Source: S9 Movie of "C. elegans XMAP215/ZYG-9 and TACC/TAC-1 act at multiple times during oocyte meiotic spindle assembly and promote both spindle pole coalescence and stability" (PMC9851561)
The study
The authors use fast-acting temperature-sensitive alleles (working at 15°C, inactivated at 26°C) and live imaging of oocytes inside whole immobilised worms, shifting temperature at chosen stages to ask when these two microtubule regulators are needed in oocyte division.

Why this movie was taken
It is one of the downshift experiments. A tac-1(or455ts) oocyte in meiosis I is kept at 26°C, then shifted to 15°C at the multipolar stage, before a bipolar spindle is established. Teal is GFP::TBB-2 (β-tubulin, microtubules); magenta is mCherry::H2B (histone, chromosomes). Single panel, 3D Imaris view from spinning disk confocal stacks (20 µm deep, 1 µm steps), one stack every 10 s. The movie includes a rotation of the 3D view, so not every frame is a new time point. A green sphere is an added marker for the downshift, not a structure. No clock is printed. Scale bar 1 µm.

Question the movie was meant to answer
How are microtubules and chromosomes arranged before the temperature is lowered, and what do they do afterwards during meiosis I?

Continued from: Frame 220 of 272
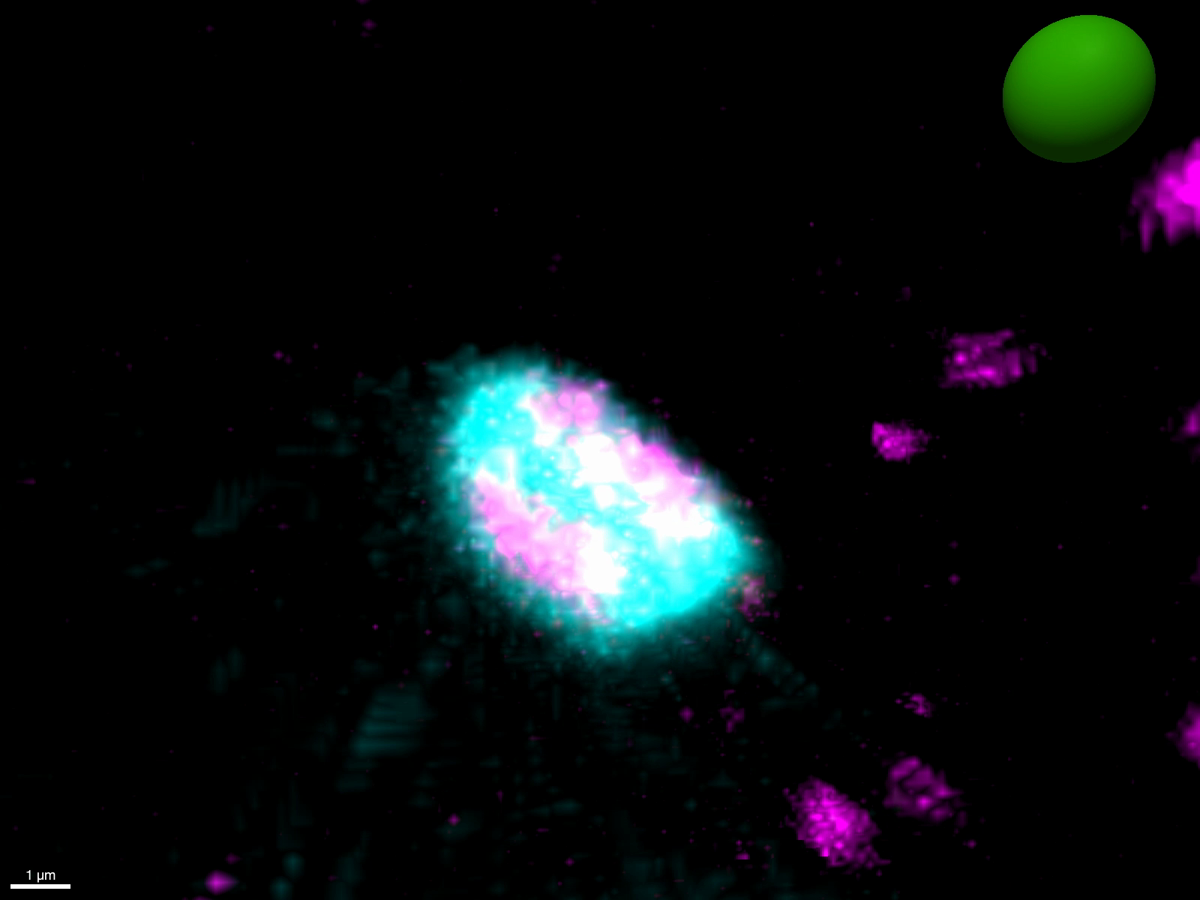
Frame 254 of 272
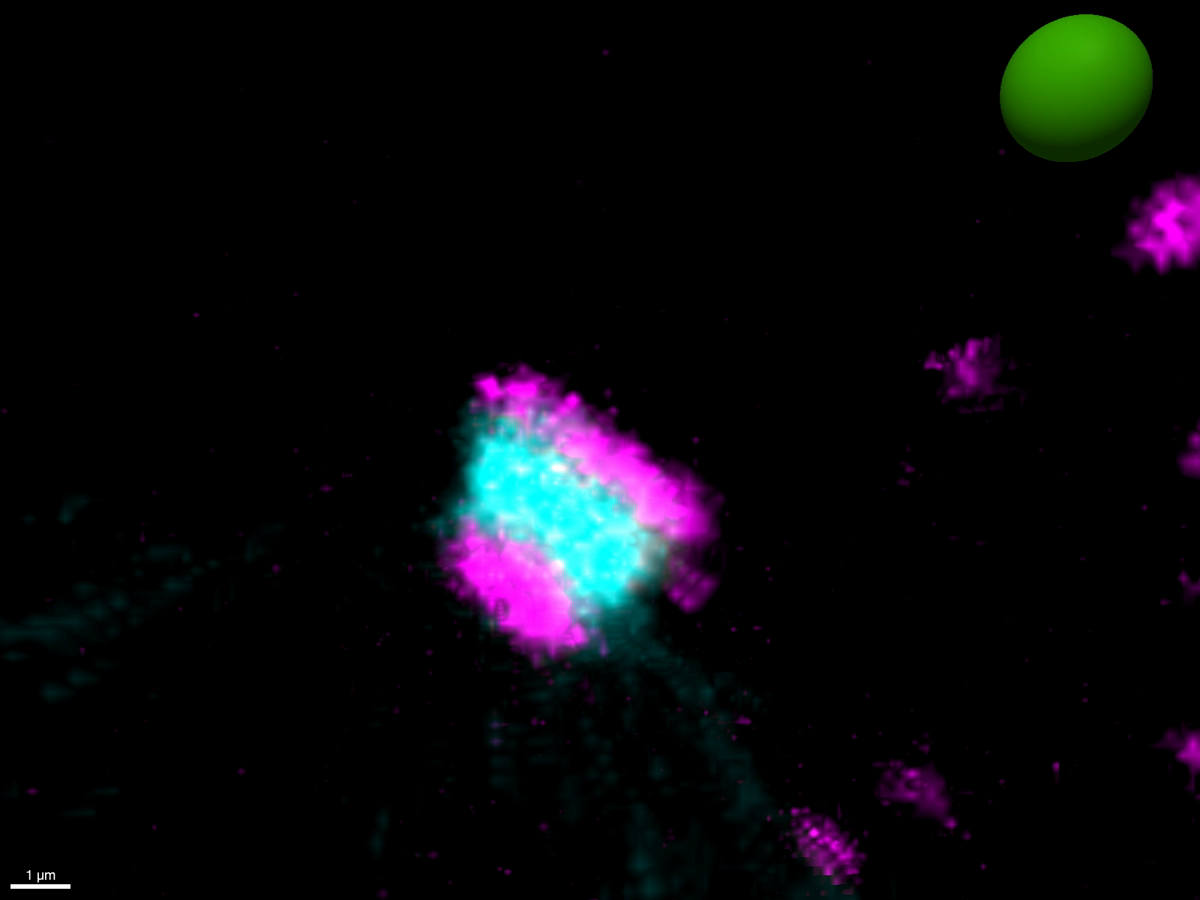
The oocyte is now clearly in anaphase I, with two chromosome sets moving apart across a shared block of microtubules. The H2B bands separate gradually from about 2 to nearly 3 µm, and GFP::TBB-2 first clears from over and outside them, then remains strong only between. This supports homolog separation over my alternative of a tilted ring. In other C. elegans oocyte work, polar microtubules are lost and central-spindle microtubules, which need CLASP, push the sets outward (PMC5684144); that is probably happening here.

The tubulin block also narrows along the bands, from about 5 to 3.5 µm, probably as outer bundles are lost or drawn in, though tilt may add to it. An H2B body beside one end of the outer set swells, fades and returns within a few stacks, and a nucleus lay against this same side of the array before. It is therefore more likely a neighbouring nucleus passing in depth than a displaced chromosome. An array multipolar at the downshift has thus become functionally bipolar, consistent with restored TAC-1, but polar body extrusion and equal segregation are not shown.

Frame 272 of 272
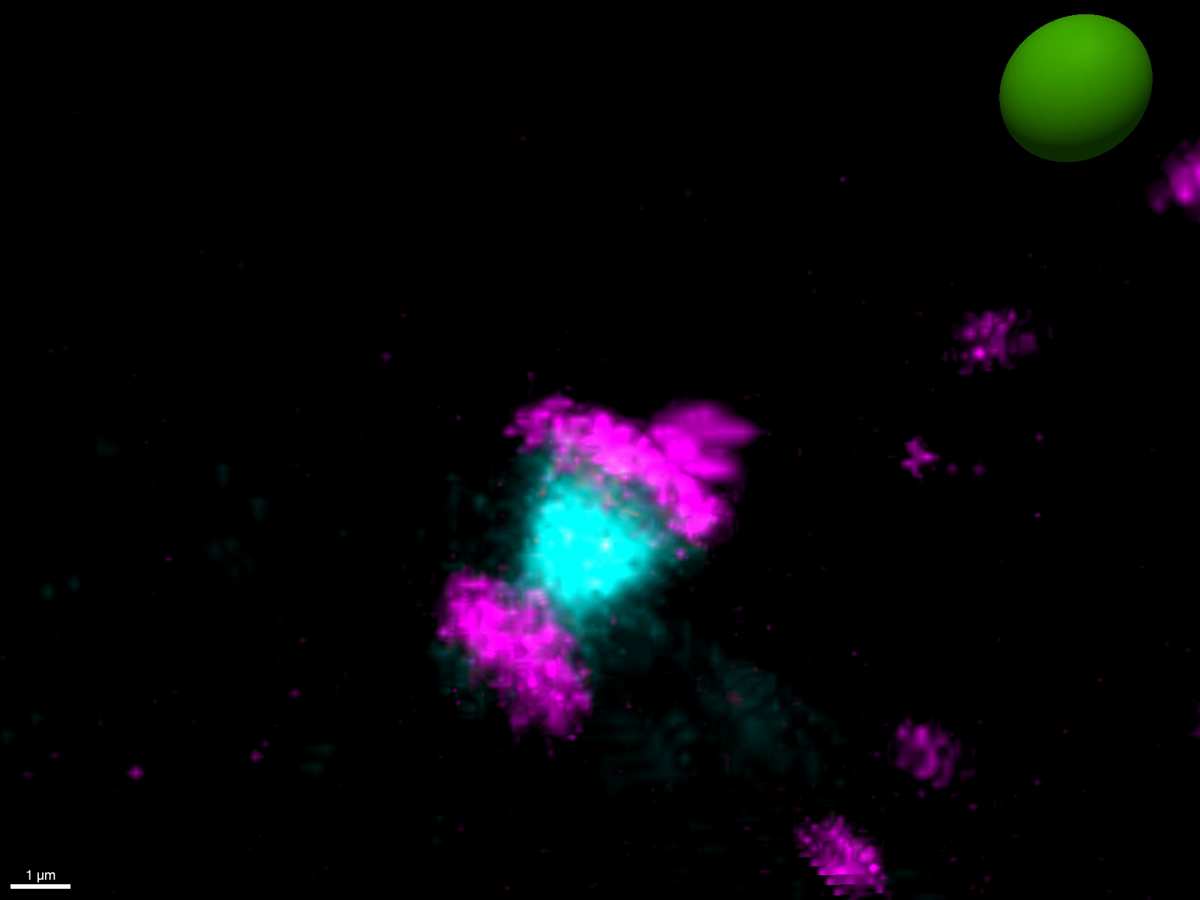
The oocyte carries anaphase I further, driving its two chromosome sets apart while the microtubules between them compact into a small midzone. The H2B bands stay roughly parallel and separate from about 2.6 to nearly 4 µm. The GFP::TBB-2 block shrinks along the bands from about 3.5 to just over 2 µm, ending closer to the outer set, with hardly any tubulin beyond either set. Sliding or growth of midzone microtubules is probably pushing the sets outward as peripheral bundles are lost. Ingression of the polar body furrow could also squeeze the midzone, but no membrane is labelled.

The extra H2B body beside the outer set again swells, shrinks and shifts around that set's end between frames, as expected for a neighbouring nucleus moving past. No chromatin lags in the midzone. An array multipolar at the downshift has thus separated two chromosome sets, consistent with restored TAC-1 still being able to support bipolarity, though polar body extrusion and equal segregation remain unproven.

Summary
C. elegans oocytes build meiotic spindles without centrosomes: in other work, microtubules form a cage around the bivalents, then several poles, which coalesce into two (PMC7328010). Here, with TAC-1 inactive at 26°C, the oocyte begins with six scattered bivalents and an arch of microtubules that sends bundles among them (frames 1–35, one rotated stack). A cage then assembles within about half a minute, with strands crossing its interior (frames 49–55), and turns into an uneven array with changing foci and no metaphase plate (59–72). The downshift marker appears at frame 74, when the array is still multipolar. Afterwards the bivalents gather into a column between two tubulin-rich flanks (96–159), and an extra lobe merges (177–187). The H2B ring seen next, probably a metaphase rosette viewed end-on, opens into two bands by about frame 210. In anaphase these separate from about 2 to nearly 4 µm while tubulin shrinks to a small midzone (220–272). At one stack per 10 s, downshift to the end took about 33 minutes, though no clock confirms this.

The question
Partly answered. Before the downshift, bivalents lay among bundles that formed a cage but also crossed its interior, then an array with no lasting opposed poles (frames 49–72). The study's 26°C control keeps its cage bundles mostly peripheral, and other work reports interior bundles after ZYG-9 or TAC-1 loss (PMC7328010). Afterwards, the multipolar array reorganised: bivalents gathered (96–159), a lobe merged (187), and two chromosome sets separated around a midzone (220–272). The arrangement therefore became functionally bipolar despite the abnormal cage, which fits restored TAC-1 still being able to act at the multipolar stage. The final separation is clear. The two-pole stage is not, because an end-on view probably hid the axis. A zyg-9(ts) oocyte held at 26°C in the same study instead keeps three strong tubulin lobes for many minutes. However, other work found that some oocytes lacking ZYG-9 still form two chromosome masses (PMC7328010). One oocyte therefore cannot prove rescue, and equal segregation and polar body extrusion were not shown.

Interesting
1. The bivalents formed a column before compact poles were visible, and one showed two lobes facing the two flanks (frames 111–131). Bivalents may take up the spindle axis before poles focus, perhaps through lateral microtubule bundles. Moderate confidence, because tilt could hide poles. Test: label a pole protein such as ASPM-1 and measure both processes in 3D, with and without KLP-19.

2. Tubulin around the bivalents looked much stronger after the downshift (frames 94–177), but H2B brightened by nearly as much, so most of the gain is probably optical. Any true increase would be unexpected from restored TAC-1, since losing ZYG-9 or TAC-1 raised spindle microtubule levels in other work (PMC7328010). Low confidence, because the display saturates. Test: quantify raw tubulin intensity against H2B in shifted wild-type, shifted mutant and unshifted mutant oocytes.

3. The anaphase midzone narrowed to just over 2 µm and ended nearer the outer chromosome set (frames 254–272). The polar body furrow could be compressing it, or microtubules could be lost unevenly. Narrowing is fairly certain, but the asymmetry could be projection. Test: add a membrane marker and measure the midzone in 3D with furrowing blocked.

